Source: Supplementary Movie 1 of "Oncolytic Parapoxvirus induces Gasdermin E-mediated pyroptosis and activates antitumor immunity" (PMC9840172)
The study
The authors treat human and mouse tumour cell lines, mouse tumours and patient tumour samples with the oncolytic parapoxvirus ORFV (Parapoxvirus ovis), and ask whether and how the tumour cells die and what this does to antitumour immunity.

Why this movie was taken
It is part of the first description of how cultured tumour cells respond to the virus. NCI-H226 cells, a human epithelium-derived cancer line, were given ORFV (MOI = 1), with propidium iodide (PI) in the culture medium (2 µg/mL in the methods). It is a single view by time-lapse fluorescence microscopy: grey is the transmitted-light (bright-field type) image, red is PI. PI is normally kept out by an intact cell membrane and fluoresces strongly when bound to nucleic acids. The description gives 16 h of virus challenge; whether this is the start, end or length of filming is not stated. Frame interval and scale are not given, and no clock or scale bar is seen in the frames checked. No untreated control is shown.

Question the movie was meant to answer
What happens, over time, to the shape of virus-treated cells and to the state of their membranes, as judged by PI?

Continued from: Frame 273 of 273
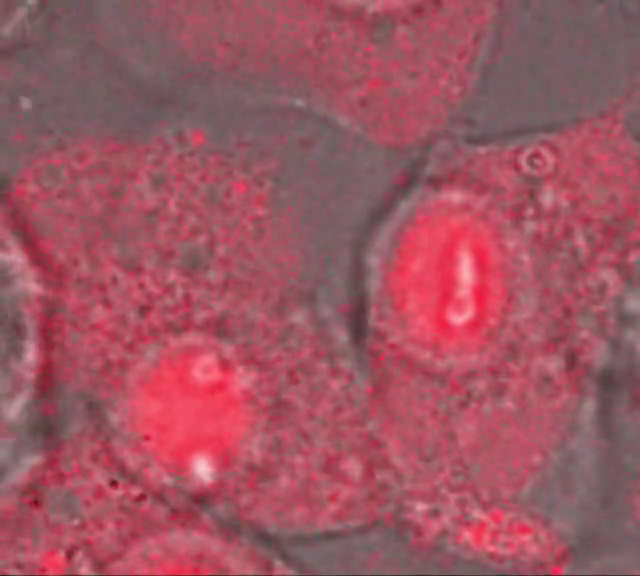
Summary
NCI-H226 cells stay spread through actin-based tension and adhesions. An intact membrane and ion pumps hold their volume and exclude PI. Only frame numbers can be given, because the interval is unknown.

From frames 1 to about 69, the central cells stayed flat and sealed, with taut borders. By frame 103 their margins had thickened and one contact had separated. By frame 137 concave borders had turned convex, a lamella had broken into granules, and pale nucleolus-like bodies had become brighter and more compact. A clear bubble rose from the lower central cell from about frame 155 and had ballooned by 171, probably because water followed ions inward.

Weak PI uptake became detectable at about frame 156 in the lower central nucleus and the granular cell below, and at about 165 in the right-hand cell. It then built up slowly. The sudden brightening at 181–184 and 218–221 is mostly a change in detection or display, because the old remnant and leaky cytoplasm brightened together. The upper neighbour widened, then gained cytoplasmic PI from about frame 220. The left-hand cell still excluded PI at the end. Neither central nucleus shrank or fragmented.

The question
The cells first contract their margins, then lose their spread form, and only afterwards admit detectable PI; ballooning and slow PI entry then proceed together. Frames 56, 137, 155–179, 205 and 273 show this order, and frame 273 shows swollen, leaky bodies with smooth nuclei instead of apoptotic fragments. The movie therefore answers the descriptive question clearly for the two central cells, and partly for their neighbours, which are cropped by the view or less advanced.

It favours lytic death but does not identify the mechanism. In pyroptotic macrophages, permeabilisation and the start of swelling coincide (PMC5682879), yet a review describes little swelling in gasdermin D pyroptosis and explosive rupture in necroptosis (PMC5752838). Another ORFV strain was reported to kill lung cancer cells by caspase-dependent apoptosis (PMC9358046), so one view should not be generalised. Without an untreated control it does not show that the virus is the cause. Early haze and low sensitivity may hide leakage before frame 156, and the late nuclear plateau is set by the display limit.

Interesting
1. The nucleolus-like bodies, pale from the start in the lower cell, gain contrast from about frame 100 and are compact by about 160, just as PI becomes detectable. Nucleolar stress or condensation may precede lysis, although a swelling, diluted nucleus would also make nucleoli stand out. I am fairly sure of the order, less of their identity. Live imaging with fibrillarin or nucleophosmin reporters, with and without ORFV, would test this.

2. The lower cell's bubble appears almost together with the first PI signal, and it stays inflated and poor in PI while its nucleus stains. The membrane may have detached from the cortex around watery fluid, with a leak too small to collapse it. I am moderately sure. Membrane and actin reporters, dextrans of different sizes, osmotic protectants and gasdermin knockouts would separate pore size from mechanism.

3. Neighbours die out of step: the lower and granular cells leak first, the right-hand cell shortly after, the upper neighbour some 55 frames later and the left-hand cell not at all. Unequal infection or differing resistance could explain this. The asynchrony is well supported, but its cause is a guess. A fluorescent ORFV with single-cell tracking could relate viral gene expression to PI entry.

